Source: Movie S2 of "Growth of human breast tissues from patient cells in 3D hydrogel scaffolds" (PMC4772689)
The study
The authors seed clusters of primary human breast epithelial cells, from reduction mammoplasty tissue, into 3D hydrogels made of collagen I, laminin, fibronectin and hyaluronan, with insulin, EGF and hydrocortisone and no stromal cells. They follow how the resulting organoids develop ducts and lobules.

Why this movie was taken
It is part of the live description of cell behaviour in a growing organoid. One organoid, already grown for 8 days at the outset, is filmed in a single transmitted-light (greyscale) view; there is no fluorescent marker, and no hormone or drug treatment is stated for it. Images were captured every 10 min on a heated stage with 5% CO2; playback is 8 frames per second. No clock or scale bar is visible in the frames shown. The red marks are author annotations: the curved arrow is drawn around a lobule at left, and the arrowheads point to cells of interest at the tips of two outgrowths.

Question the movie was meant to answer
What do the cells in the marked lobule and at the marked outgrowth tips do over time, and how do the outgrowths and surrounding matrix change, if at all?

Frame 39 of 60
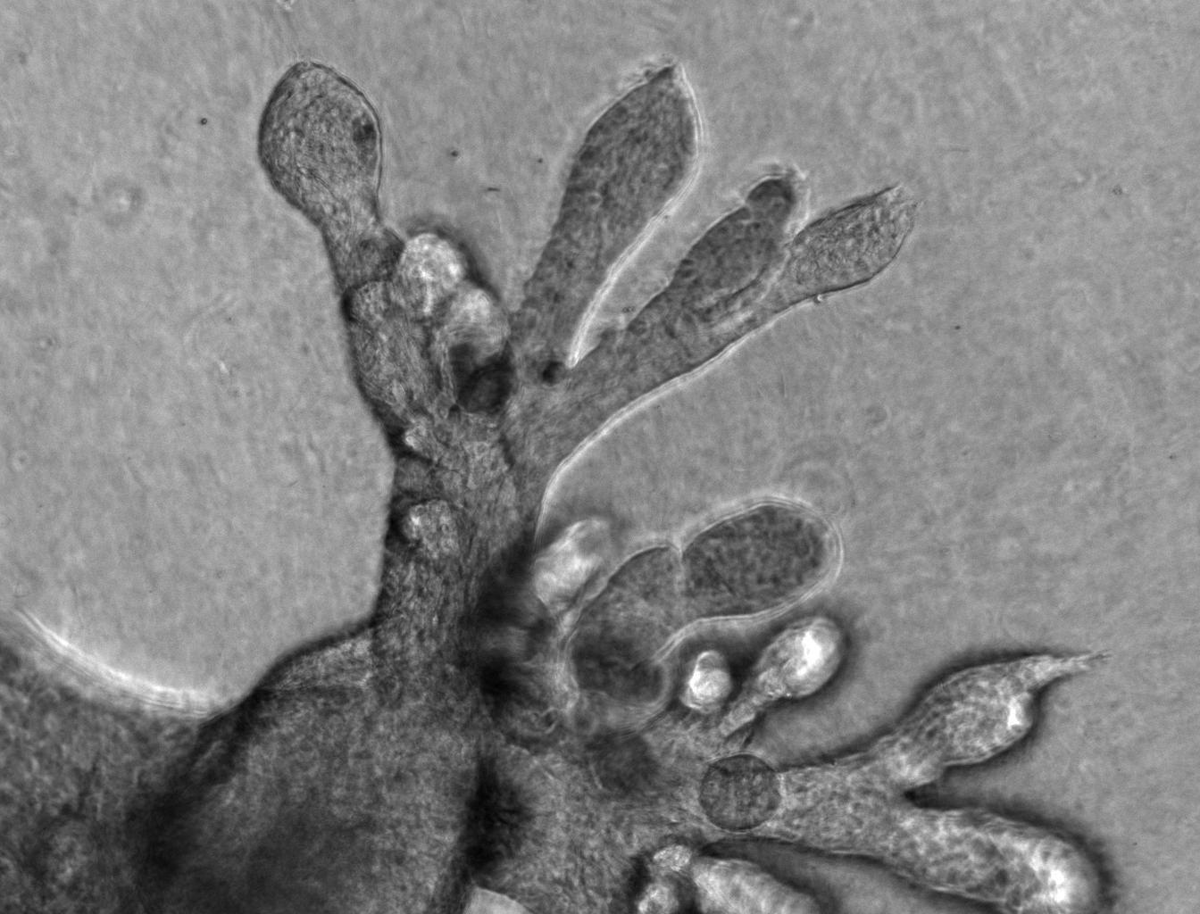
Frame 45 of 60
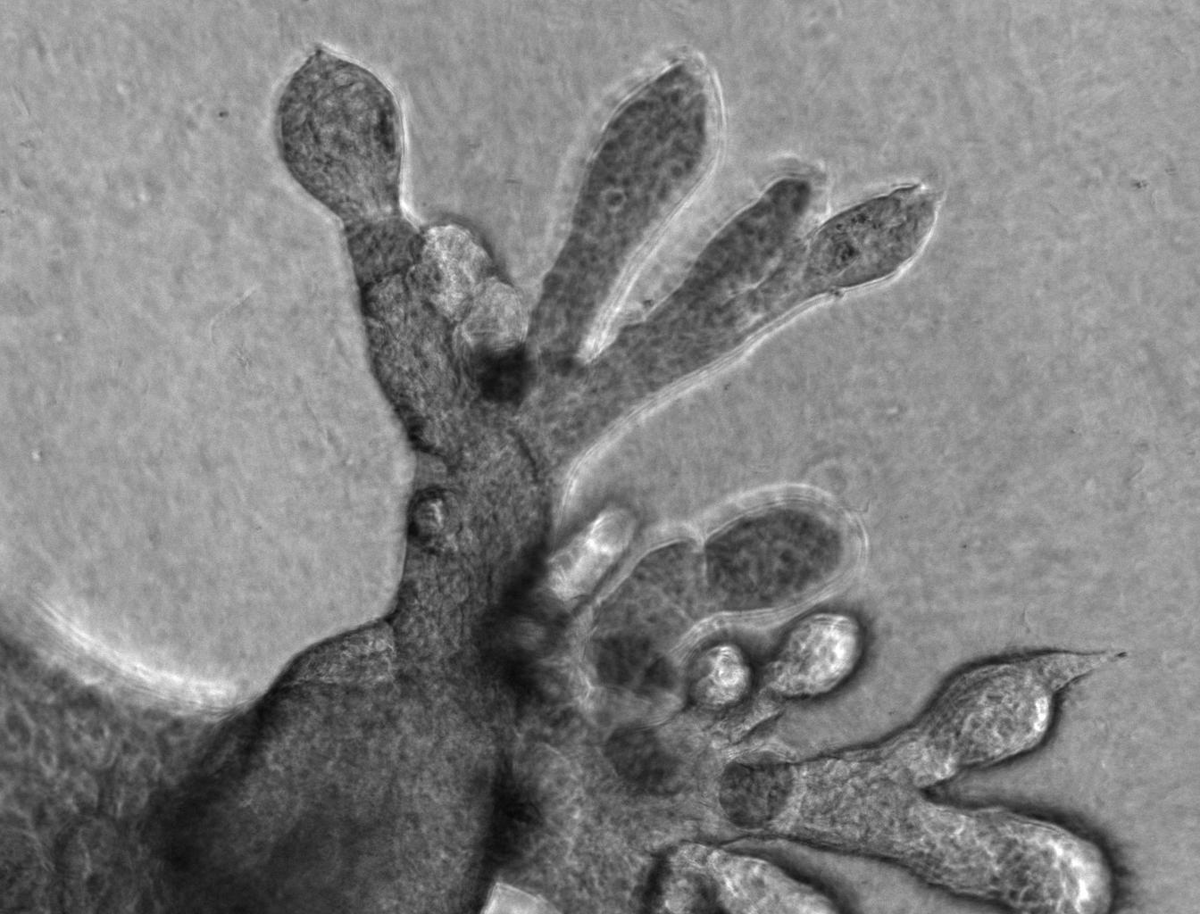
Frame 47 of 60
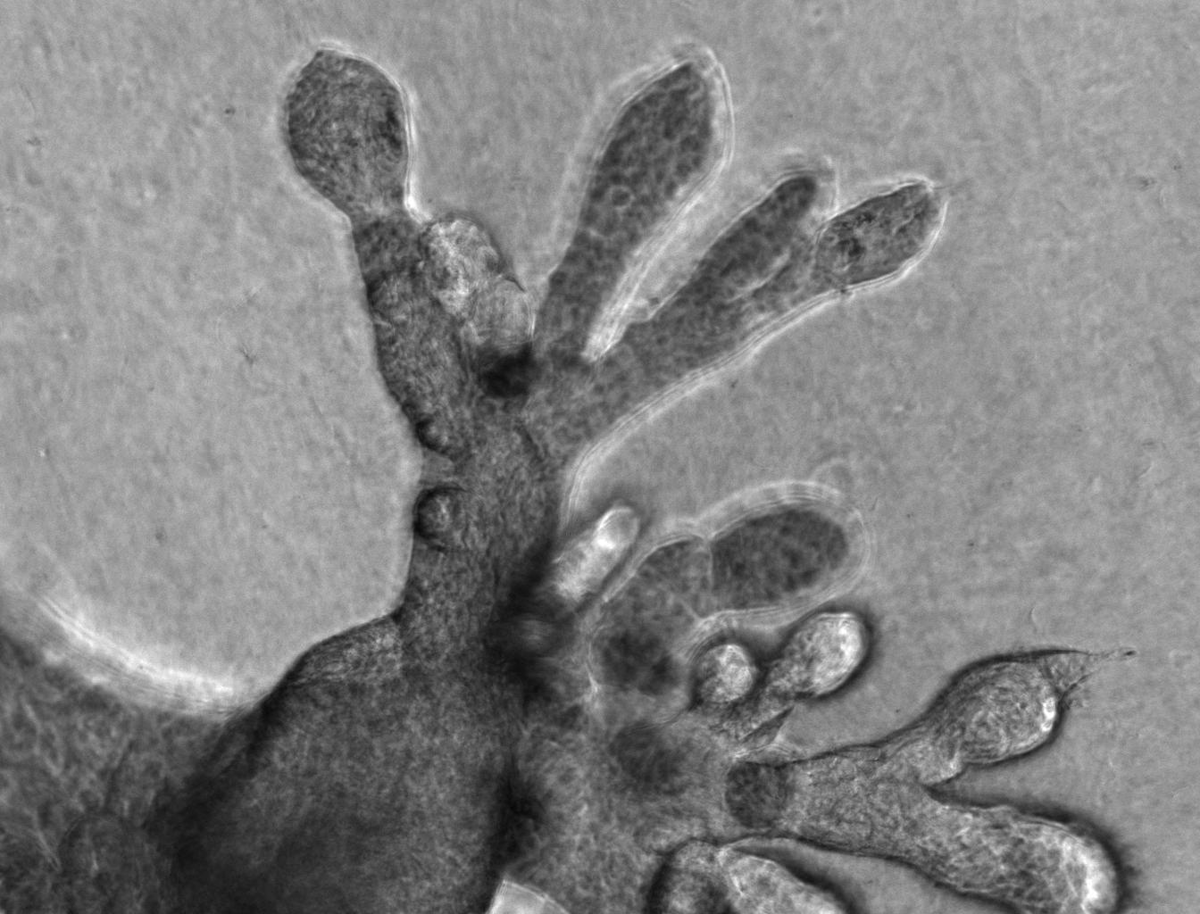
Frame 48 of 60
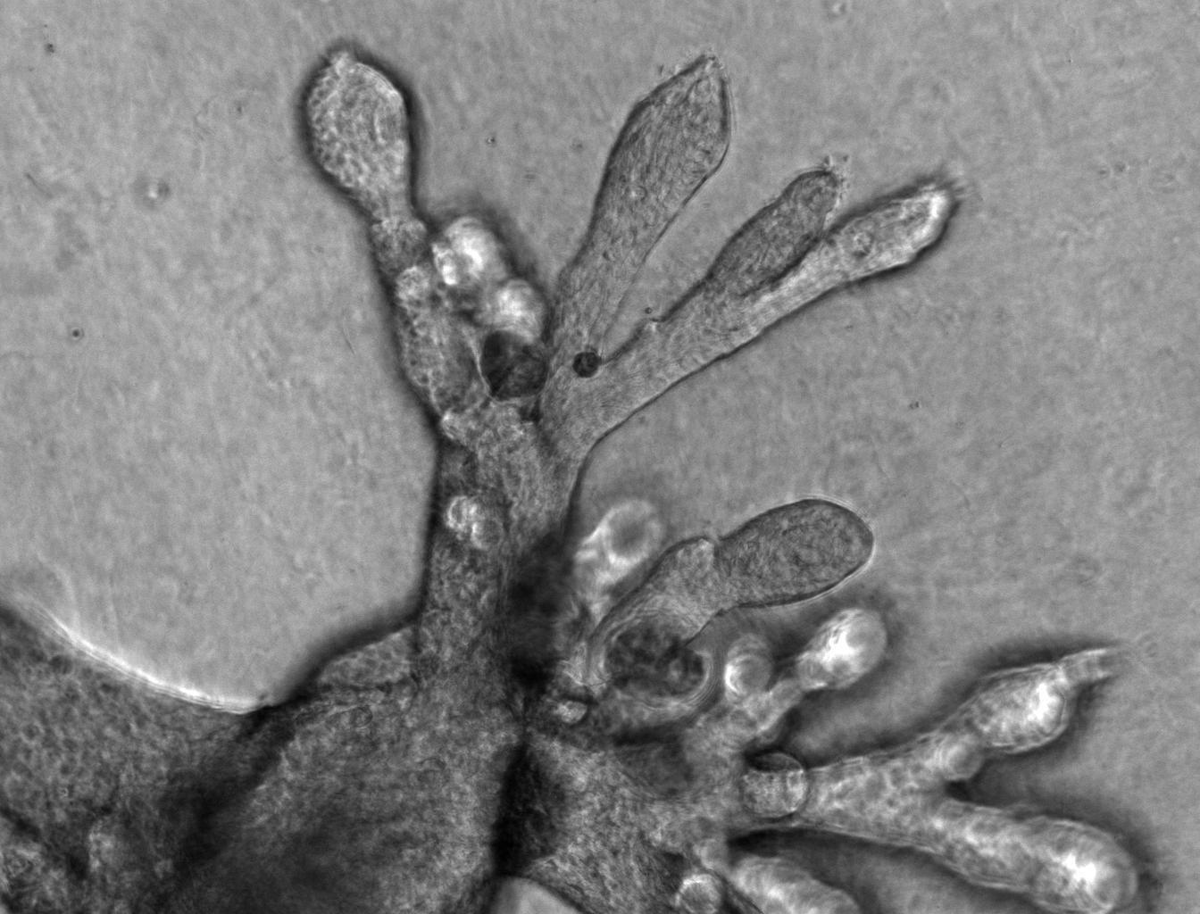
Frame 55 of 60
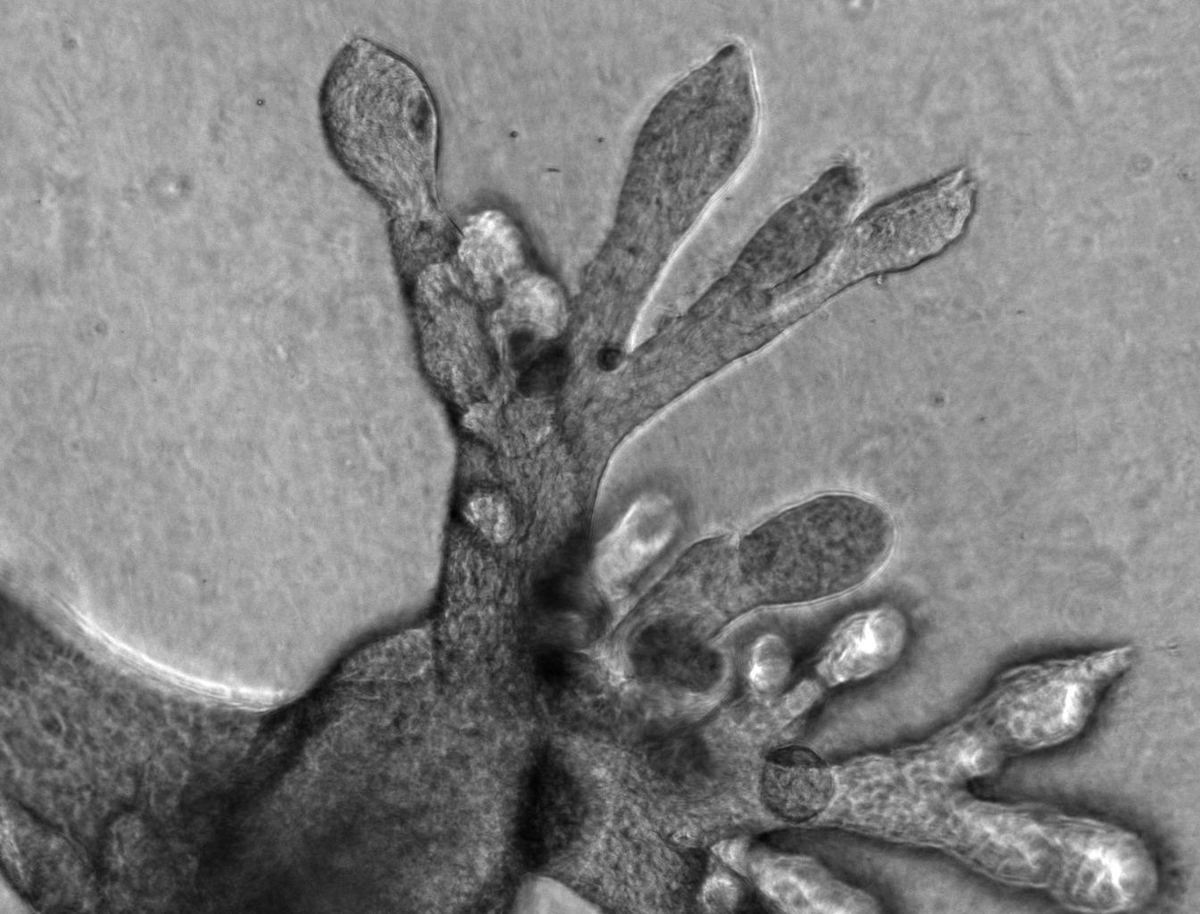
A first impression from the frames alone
Cell motion slows in separate buds at about the same time. Seen: the lobule grain is restless up to about frame 39, slower by frame 45, and nearly fixed from image to image by frames 55-60. The earlier notes record slowing in the middle outgrowth and lower bud too. Buds that turn in different senses yet quiet down together suggest a shared cause: medium depletion, light exposure, temperature, or tissue-wide maturation or jamming. Epithelia can jam as density or junction strength rises, but nothing here identifies a mechanism. Different focal planes limit the comparison, although similar planes were livelier earlier.

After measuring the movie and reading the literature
Cells slow in seven buds of one organoid
Late in a 24-hour film of one lab-grown human breast organoid, cell motion was lower in all seven buds measured, clearly so in six, with start times that overlap only loosely; the cause was not tested and could be tissue maturation or worsening conditions on the microscope.

What cannot be shown comes first. No movie tests a cause, every bud comes from one organoid in one session, focus matching was done in two of seven buds, and exact synchrony was tested and not supported.

The slowing itself is there. Cells in the left lobule of this day-8 human breast organoid churn until about frame 39 and are nearly still by frames 55-60. After removing gel drift, median speed is lower late than early in seven of seven buds, with separated interquartile ranges in six of seven. The lobule falls from 1.89 to 0.65 pixels per ten-minute frame, the oval bud from 1.70 to 0.47, the middle outgrowth from 1.38 to 0.49; gel reads 0.3-0.4. The right tip is weakest: its ranges overlap, its texture contrast rises late, and its speed reads 1.1 again near the end. Over three frames, matching hardly improves in the middle outgrowth or in the lower bud in this field.

The movie is the last 8.5 hours of the 24-hour Movie S5, after eight copies of a title image, so the lobule calms from about 20 hours into filming. Movie S6, an adjacent field, adds two buds and confirms the lower one, within the same organoid. S3 covers the first hours and S4 has no usable late period, so there is no independent repeat.

Focus creeps and is reset. At matched bud darkness the difference remains: late frames lower in 8 of 8 lobule pairs and 10 of 10 oval pairs, though early frames are reused. Late frames are not duplicates, and steady stage drift argues against a shortened interval.

Timing supports the reader's shared cause only in part. Four ramps start at frames 37-40, but three others start at 16-30 and speed steps run from 31 to 52. Related organoids show unsynchronised branches and persistently rotating alveoli, which makes joint quieting unexpected and favours, modestly, a change in stage conditions. Drift reversal shows an unsteady setup but came hours earlier. Maturation with jamming, or a pause the film is too short to see end, remain open.

The nearest opened paper, PMC10903482, reports slowing under treatment. In the source passages and Figs. 2 and 4, I found rotation, migration and elongation cycles but no cell slowing. What is left as new is small: one organoid with no stated drug, quieter in every bud measured, cause unknown. Unfilmed sister organoids, a medium change and depth stacks would separate the explanations.

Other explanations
1. Maturation or jamming, about 0.3. For: known in crowded epithelia (openings only) and named in the 2022 organoid paper; gradual declines in middle, fat and bottom buds; the lobule decorrelates most at about 16-20 h, when bulbous, then calms. Against: lobule, oval, right tip and S6 lower bud calm over 7-19 frames despite different shapes. Density and junctions were not imaged.
2. A pause in cyclic motion, about 0.15. For: the source paper reports elongation that ceases and restarts; the film ends too soon to exclude recovery; the right tip's 1.1 reading at the end could be one. Against: reported cycles are unsynchronised between branches.
3. Imaging artefact for the whole effect, about 0.1. Against: focus-matched pairs in 2 of 2 buds tested; no duplicated late frames; x drift per frame stays at 3.1-3.5 px late, which argues against a shortened interval unless drift accrues per acquisition. For: focus matching was not run in the other 5 buds, so contrast or plane may explain part there, most plausibly at the right tip; deeper layers were never imaged.
The rest, about 0.05, is several unrelated local causes.

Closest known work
Nearest opened: PMC10903482 (by keyword), optical flow in human mammary organoids. Same: collective motion in branches, rotation in alveoli, and slowing or halt under treatment (E-cadherin block within 15-24 h; another treatment after 15-20 h). Differs: untreated branches unsynchronised, untreated alveoli rotating persistently.
PMC8115695 (opened by keyword): protease inhibition raises density and slows collective motility; drug-induced.
PMC7612858: attempted, not open, unchecked.
Search openings only, not opened: PMC7404176, PMC9577106 (jamming or arrest in epithelia), PMC13328156 (brightfield phototoxicity in follicles).
Left as new: late slowing in 7 of 7 buds of one organoid with no stated drug, not found in the passages read; its cause is open.

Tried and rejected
Simultaneous onset: tested, not supported (decorrelation steps frames 26-49, speed steps 31-52).
Raw frame difference: swamped by stage drift and refocus jumps.
Tip template tracking, to see whether elongation also stops: inconsistent, scores down to 0.35 at the right tip; no conclusion.
S4 as an independent organoid: speed falls with settling gel jitter; not used.
Steady decline over 24 h: rejected for the lobule, NCC about 0.9 to 0.6 to 0.95, partly confounded by focus and shape.
Lag-3 NCC as a second measure: rises clearly in lobule and S6 lower bud, hardly in middle or S5 lower bud.
Earlier wording 'calm in three late focal settings' dropped: frames 42-47 are intermediate, and the last setting has one usable S2 transition.
Not run: focus matching in 5 of 7 buds.
S5 frames 60-91 are strongly defocused and not used for timing.

